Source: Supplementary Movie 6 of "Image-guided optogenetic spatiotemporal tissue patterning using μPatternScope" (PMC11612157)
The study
The authors build a projector system that sends computer-controlled light patterns onto cells under a microscope, and pair it with CHO-K1 ApOpto cells, a hamster ovary line engineered so that blue light turns on a gene for a constitutively active caspase-3, a protease of the apoptosis pathway.

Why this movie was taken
It records an automated tic-tac-toe game between two computer players on a 2D culture. Each turn, one of nine positions is lit for 5 h with a blue circle or cross pattern (about 260 µW/cm²); software reads images of all positions before the next move. The nine panels (3 × 3) are nine non-overlapping fields mapped to the game grid, seeded at different densities. Only the SYTOX Blue channel is shown (cyan), a stain for nuclei of dead cells; living cells and the projected light are not shown. Objective 4X with 1.5X extra magnification; images every 5 h, clock printed from 0 to 50 h. No scale bar is visible.

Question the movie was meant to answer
Where and when does SYTOX Blue signal appear in each of the nine fields, and how does it relate to the projected patterns?

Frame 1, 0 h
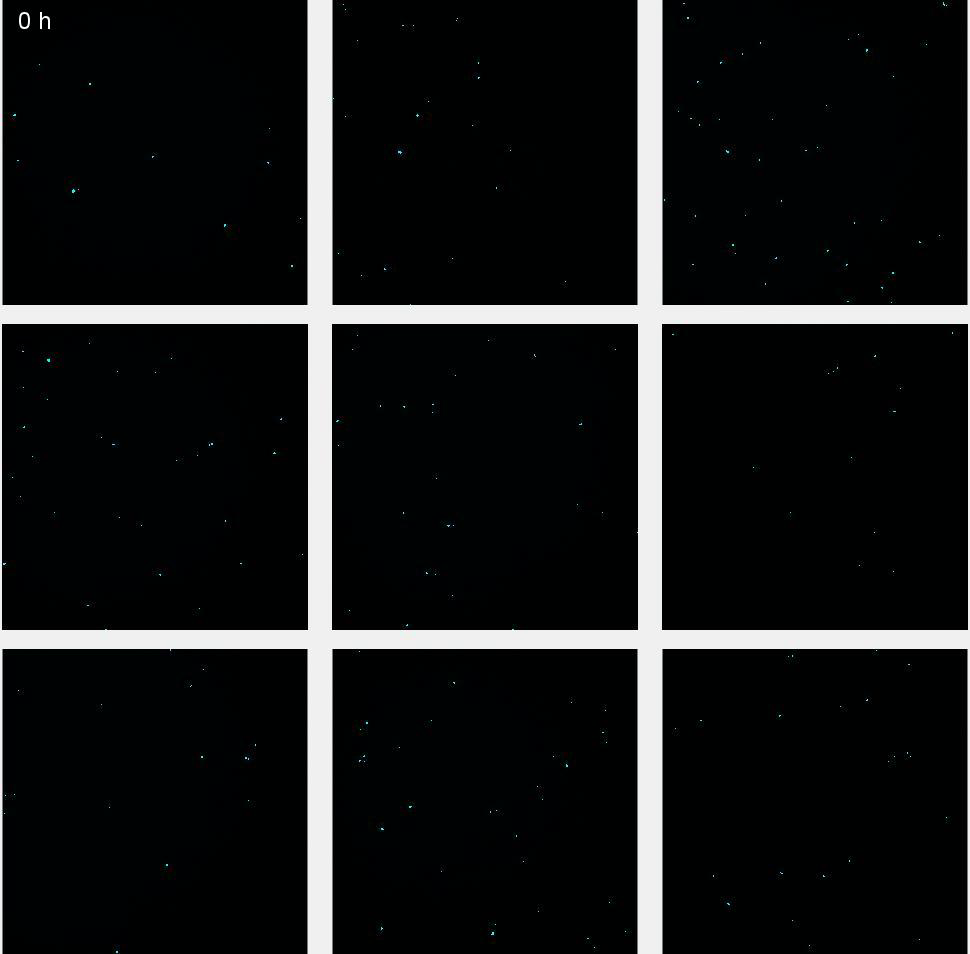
Each of the nine fields holds a living sheet of CHO-K1 ApOpto cells, which are unlabelled and so invisible here. Blue light switches on a gene for constitutively active caspase-3, so a lit cell must first transcribe and translate the protease. Caspase-3 then cleaves cell proteins and dismantles the cell from within. SYTOX Blue cannot cross an intact plasma membrane, so it reports only the end of this chain, when the membrane fails and the dye reaches nuclear DNA. Apoptotic cells that are not scavenged go on to this leaky stage, secondary necrosis, which caspase-3 itself can promote by cleaving DFNA5 (PMC5216131); whether these cells use that route is unknown. Signal should therefore lag the light. The companion projection movie of this game shows the central field lit first, with the inside and outside of a circle bright and the ring itself dark. The symbols should therefore be drawn in spared cells, and the game tests whether death stops at each symbol's edge and whether unlit fields survive.

At 0 h the cultures are essentially intact, with only sparse, scattered SYTOX-positive nuclei in every field and no circle or cross. This is probably the background death of any culture, from handling, seeding or occasional spontaneous loss, perhaps with some leaky transgene expression. The top-right field of the grid has the most dead nuclei, about 40, and others only about a dozen, which could reflect the different seeding densities, though without a live-cell channel the fraction dying cannot be judged.

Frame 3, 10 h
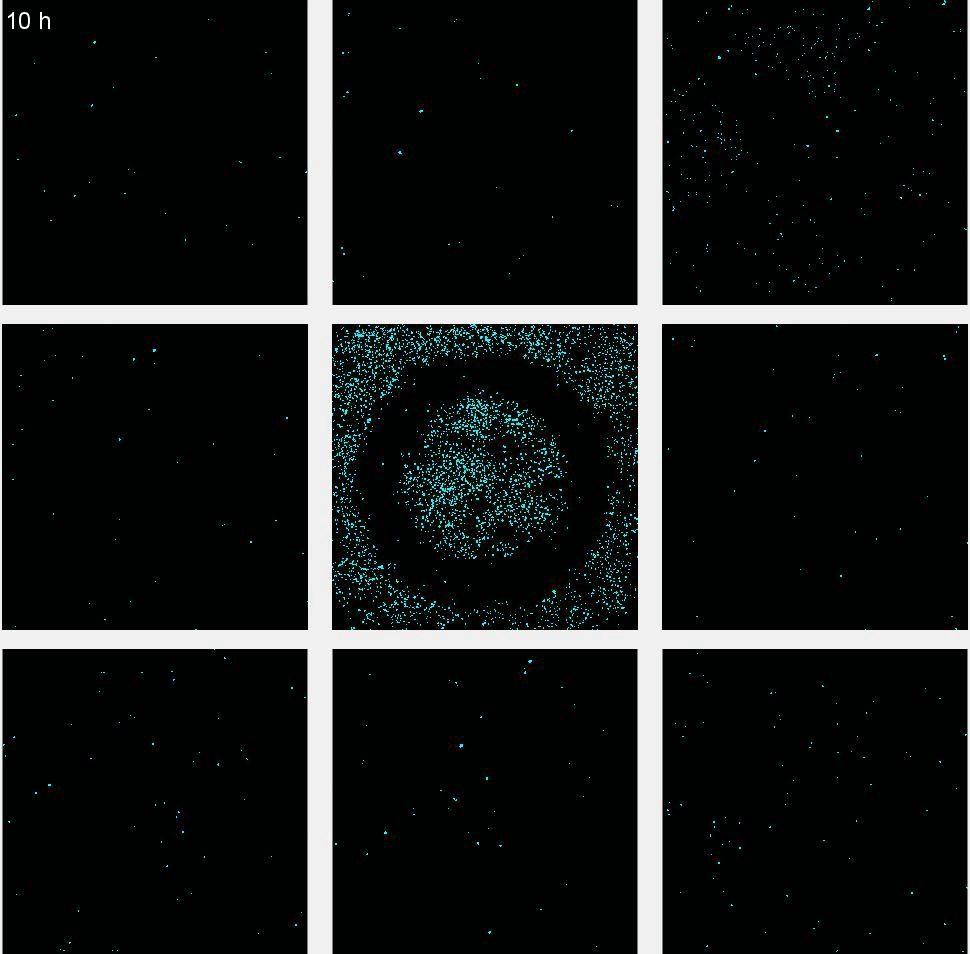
The ApOpto cells in the central field have died en masse by 10 h, while a ring of neighbours has kept intact membranes. At 5 h, as this field's light ended, only about 100 nuclei had taken up SYTOX, thinly spread inside and outside the ring; by 10 h there are about 3,000, so nearly all membranes failed after the light had gone. Dead nuclei fill the disc inside and the area outside, but only a few dot the ring. The companion projection movie shows that exactly these zones were lit and the ring was dark, so the symbol is drawn in spared cells. The fairly sharp borders suggest that caspase-3 kills mainly the cells that make it, with little bystander death.

In the top-right field, about 270 fainter dead nuclei, clustered at the top, left, bottom and right, match the gaps between a cross's arms. These gaps were lit as the second move from 5 h, and their cells are just beginning to leak. The other seven fields hold only about 25 to 70 scattered dead nuclei each, so widespread death is not a culture-wide effect.

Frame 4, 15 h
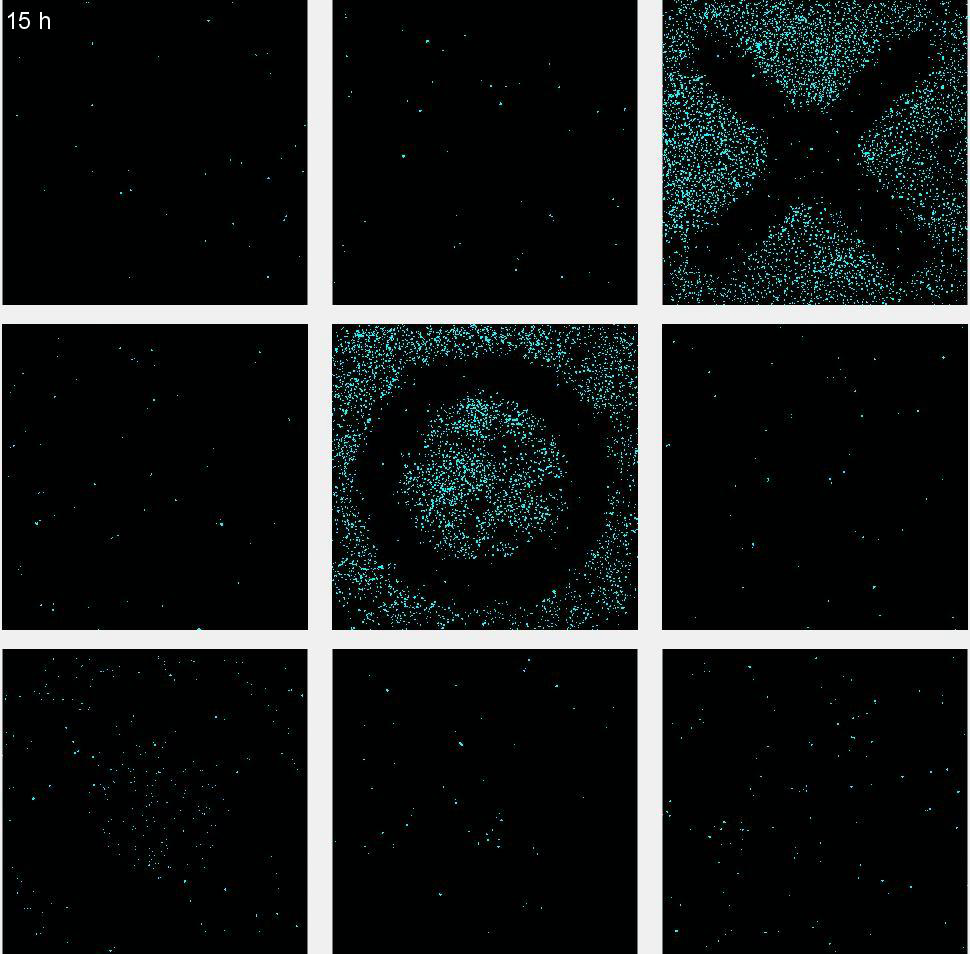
The ApOpto cells in the top-right field have now lost membrane integrity en masse, from about 270 SYTOX-positive nuclei at 10 h to about 3,600. They pack all four wedges between the arms of a cross, more densely in the left and top wedges, while the arms hold only a few dozen scattered dead nuclei. The companion projection movie shows the wedges lit from about 5 to 10 h and the arms dark, so the cross is drawn in unlit cells and over nine tenths of the membranes failed after the light moved on. Lit cells would then be committed by caspase-3 already made, or still being translated from existing mRNA.

The bottom-left field is the third move, lit since 10 h: about 250 faint dead nuclei have appeared in a central disc and toward the edges, the early stage of a circle. Leakage that is still sparse when the light ends, as in the two fields before it, suggests a reproducible delay in the death program.

The central field matches 10 h nucleus for nucleus while loose spots elsewhere shift, so it is a held image and cannot prove continued ring survival. The six unplayed fields show no pattern, but their scattered dead nuclei have slowly accumulated, about two- to fivefold since 0 h, to between 30 and 110 each.

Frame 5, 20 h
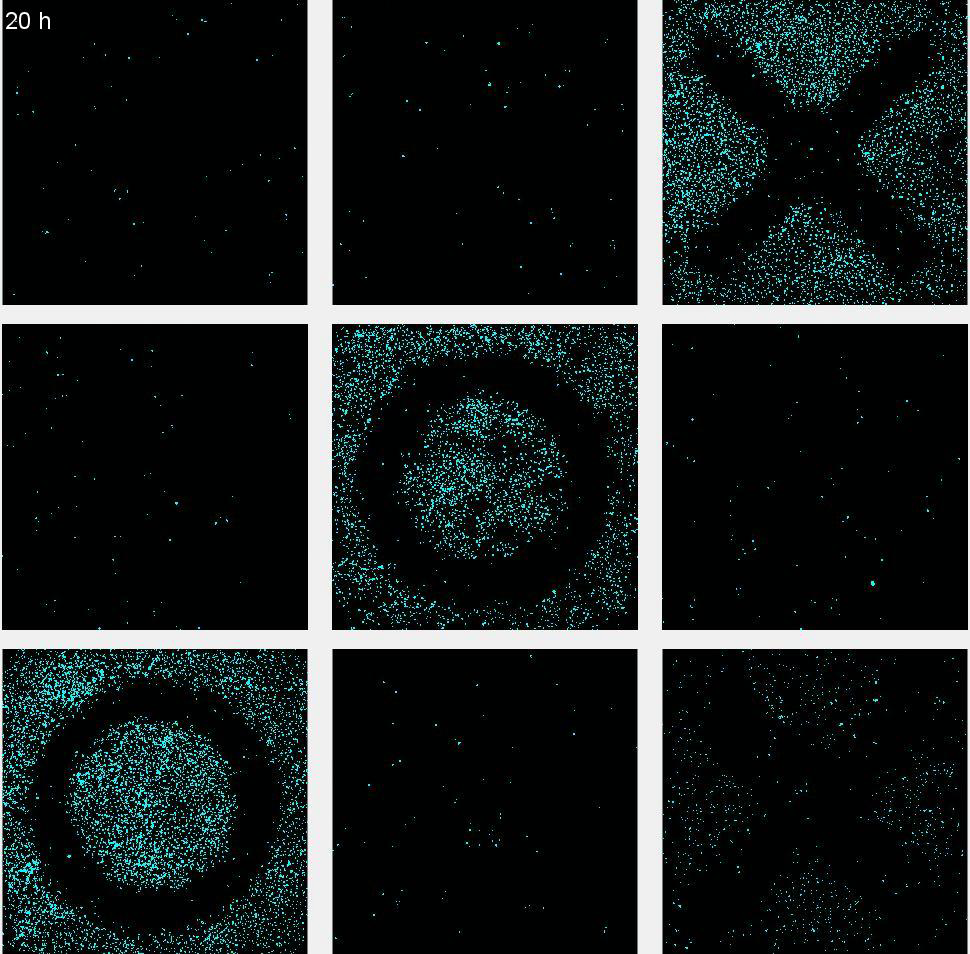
The ApOpto cells of the bottom-left field have now died en masse, going from a faint scatter of about 250 SYTOX-positive nuclei to about 4,000 within 5 h, all after their light ended at 15 h. Images 5 h apart cannot show how synchronous this is; in the sibling game, imaged hourly, the count climbs over about 4 h, so cells probably reach a lethal caspase-3 level at different times. The early dead nuclei already lay in the central disc and outer zone. Those same zones have filled in while most of the ring stays sparse, and death has reached only a narrow fringe past the light's edge. Dead nuclei are about a third denser in the lit zones than in the central field, probably because this field was seeded more densely.

In the bottom-right field, faint dead nuclei now cluster in four wedges around a cross, the fourth move, lit since 15 h. About 800 cells have leaked here as the light ends, against about 100 to 270 at that point in the three earlier fields, so this field is dying sooner. Higher cell density, culture age, stray light or leaky expression before its turn could each explain this. The two earlier patterns are held images. The five unplayed fields show no pattern, with 60 to 80 scattered dead nuclei each.

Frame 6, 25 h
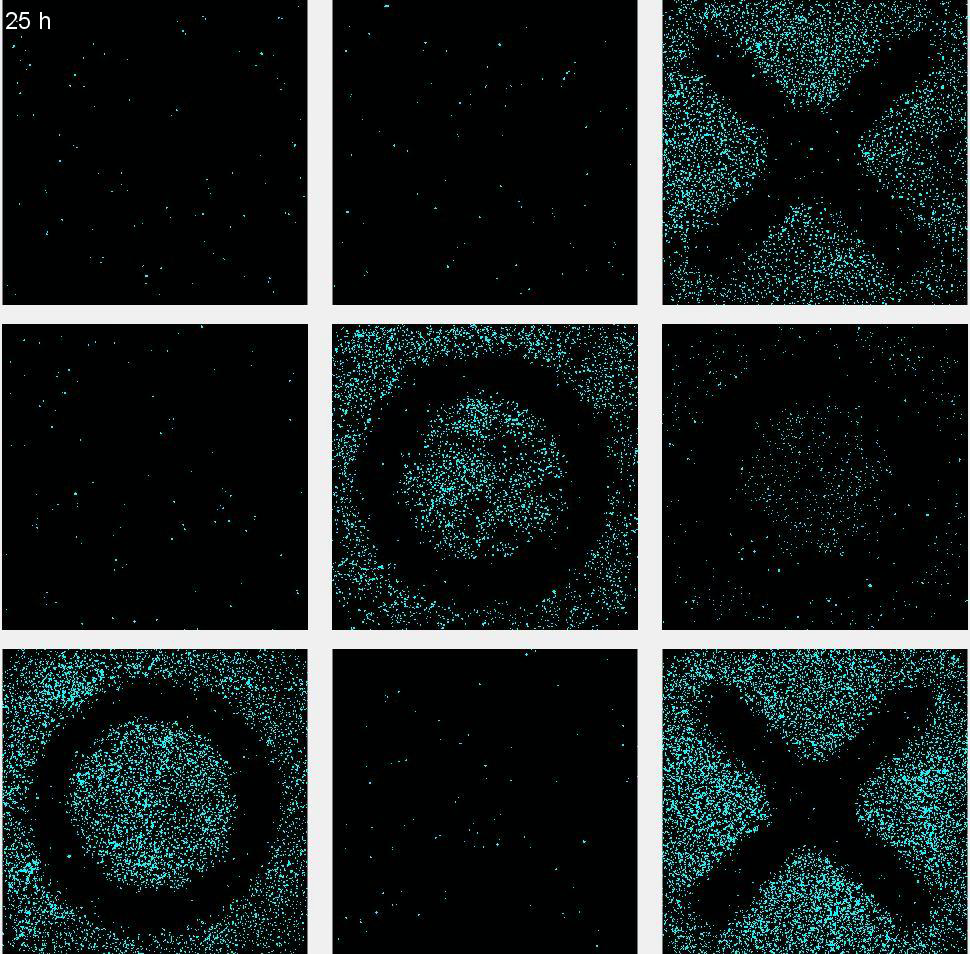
The ApOpto cells around the cross in the bottom-right field have now lost membrane integrity en masse, turning sparse early deaths into four packed wedges of about 4,400 SYTOX-positive nuclei within 5 h. The arms remain nearly free of dead nuclei. This is the fourth field to show sparse leakage followed by mass death, which supports a delay set by making caspase-3 and dismantling the cell. The corners beyond the arm tips held few dead nuclei at 20 h but have now filled in, so cells there leaked later. The companion projection movie shows these corners lit less brightly than the wedges near the center, so their cells probably accumulated the protease more slowly.

In the middle-right field, cells are beginning to leak at the end of the fifth move. About 800 faint dead nuclei mark a circle's central disc, with fewer in the outer zone, which also appears dimmer in the projection. The four unplayed fields show no pattern, so 25 h in culture has not by itself caused mass death. Their scattered dead nuclei have nevertheless climbed to about 75 to 95 each, eightfold in the top-left field since 0 h, a slow background loss that needs no projected light. The three older patterns are held images.

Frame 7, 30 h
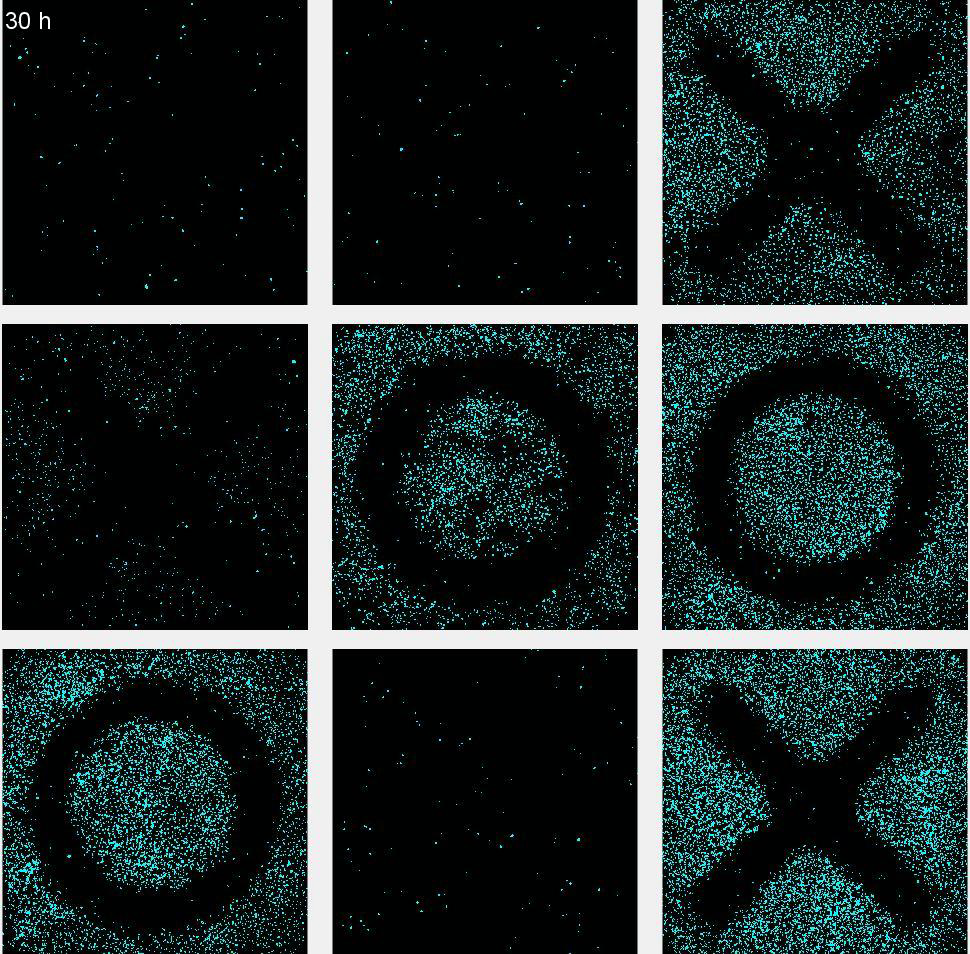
The ApOpto cells of the middle-right field have now lost membrane integrity en masse, from about 800 to about 4,500 SYTOX-positive nuclei, packing both the central disc and the outer zone. The outer zone, which at 25 h had about a third of the disc's coverage by dead nuclei, now has about three quarters. Weaker light at the periphery therefore probably delayed death there without preventing it in many cells, as they slowly reached a lethal caspase-3 level. The dead disc has also widened past its projected edge by about a tenth of its radius, into what looked like ring at 25 h. Cells at its rim probably received blurred, dimmer light and leaked late, though limited bystander killing cannot be excluded. The rest of the ring holds very few dead nuclei.

Cells in the middle-left field are just beginning to leak at the end of the sixth move: about 700 faint dead nuclei form four wedges around a cross, while its corners and arms stay sparse. The three unplayed fields show no pattern and hold only about 90 to 110 scattered dead nuclei each, so their cells have stayed largely intact for 30 h beside dying fields. The four older patterns are held images.

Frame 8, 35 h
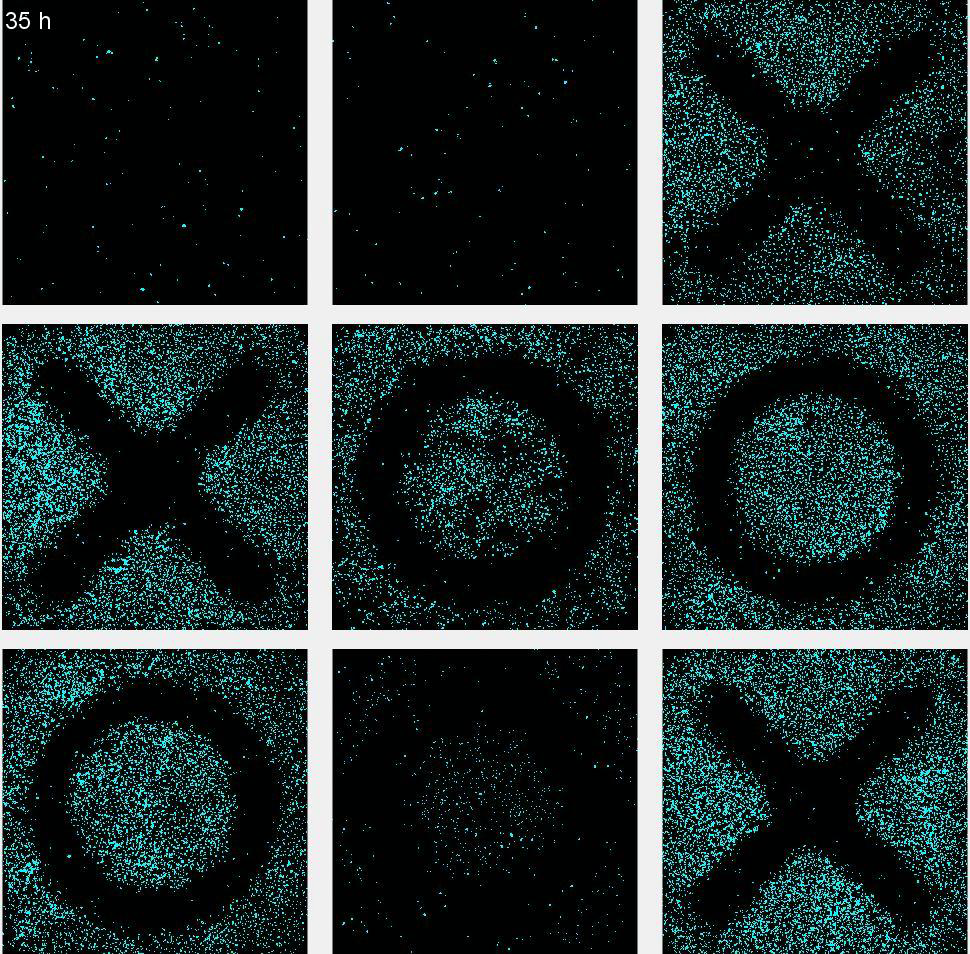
The ApOpto cells around the cross in the middle-left field have now lost membrane integrity en masse, with about 4,100 SYTOX-positive nuclei packing all four wedges and filling the corners that were sparse at 30 h. The wedge tips have also crept slightly inward, as the disc rim did in the middle-right field, so cells at the light's edge probably received a smaller dose and leaked late. Most of each arm still holds very few dead nuclei. Death is densest in the left wedge, probably because more cells were seeded there; the companion projection shows the left and right wedges about equally bright, so uneven light is an unlikely cause.

In the bottom-middle field, cells are starting to leak at the end of the seventh move: faint dead nuclei fill a circle's central disc and dot the corners. These cells showed only scattered deaths through 30 h, and about 740 have already leaked as their light ends, several times more than in the first three fields at that point. Waiting has therefore not blunted the light-triggered program. The two unplayed fields hold only about 110 to 120 scattered dead nuclei each, and the five older patterns are held images.

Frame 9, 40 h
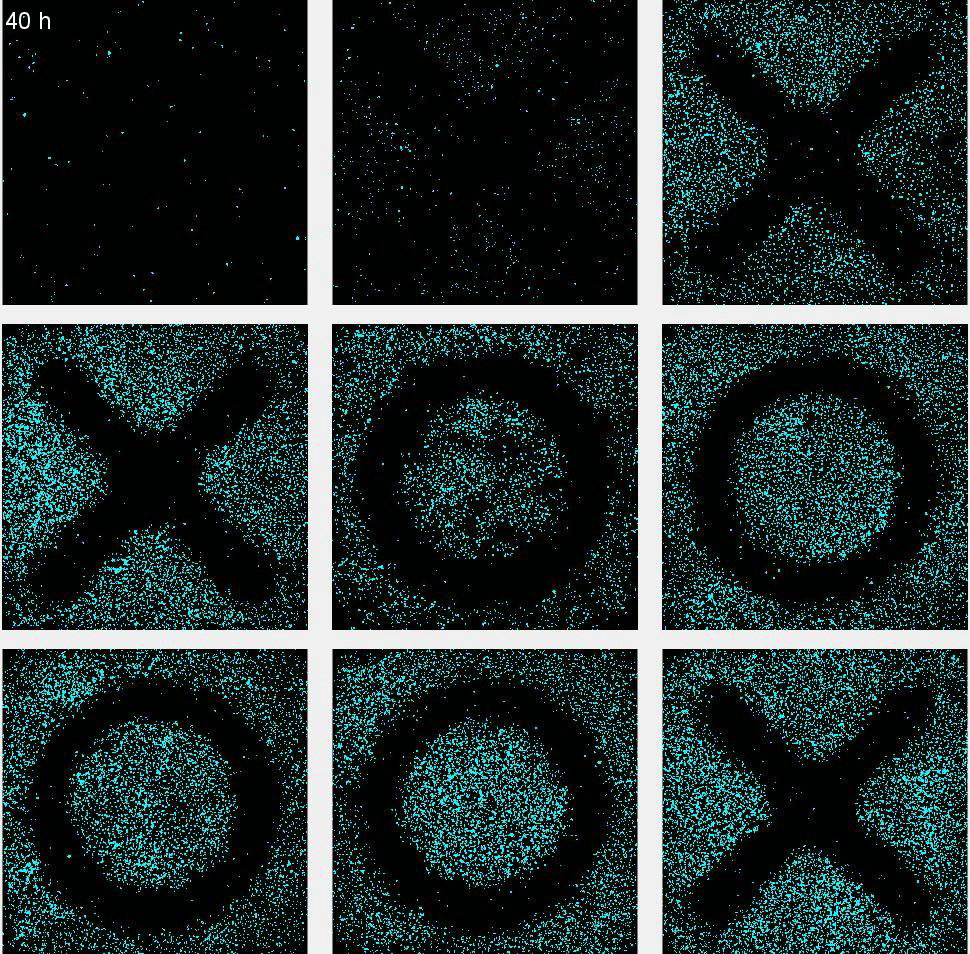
The ApOpto cells of the bottom-middle field have now lost membrane integrity en masse. About 4,300 SYTOX-positive nuclei pack the central disc, and the outer zone, which held only scattered nuclei in its corners at 35 h, has filled in around a nearly clear ring. These cells waited 30 h before being lit, yet sparse leakage again turned into mass death in the 5 h after light, so the program still works. It may even run faster: about one in six of these nuclei were already stained when the light ended, against about one in thirty in the central field, the first to be lit. Dead nuclei are densest in the disc and one outer corner, probably reflecting local cell number, with stronger light at the center perhaps adding to it.

In the top-middle field, cells are starting to leak at the end of the eighth move: about 770 faint dead nuclei form four wedges around a cross.

The top-left field, the only one unplayed, shows no pattern. It holds about 130 dead nuclei, hardly more than at 35 h but roughly ten times its count at 0 h, so spontaneous or leaky death is slow rather than absent. Their positions shift between images, so loose corpses probably drift or detach. The six older patterns are held images.

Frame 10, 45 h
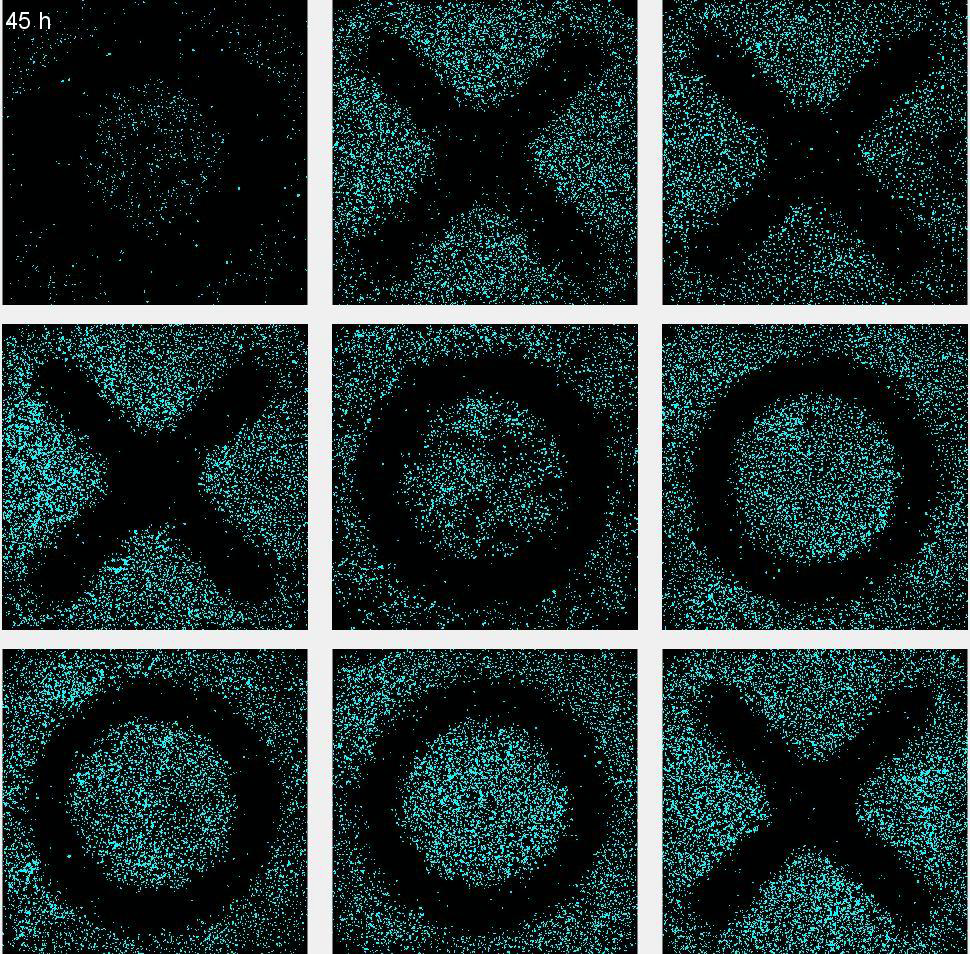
The ApOpto cells around the cross in the top-middle field have now lost membrane integrity en masse, with SYTOX-positive nuclei going from a faint scatter to four packed wedges of about 4,500. The arms stay mostly clear but hold about twice as many scattered dead nuclei as those of earlier crosses, especially toward the center and lower arm tips, so their edges are less crisp. Stray light, leaky caspase-3 expression, higher background death in this older culture or drifting corpses could each explain this; dead nuclei were already scattered through this field at 40 h.

In the top-left field, cells are starting to leak at the end of the ninth and last move: faint dead nuclei fill a circle's central disc and, more thinly, the corners. Over the previous 40 h this field built up only about 130 scattered dead nuclei, but in 5 h of light it reaches almost 1,000, laid out in the lit zones. Death on this scale therefore fits a response to light rather than to culture age, and the switch still works after that wait. More cells have leaked here by the end of the light than in any earlier field, so long-waiting cells seem to die sooner. The seven older patterns are held images.

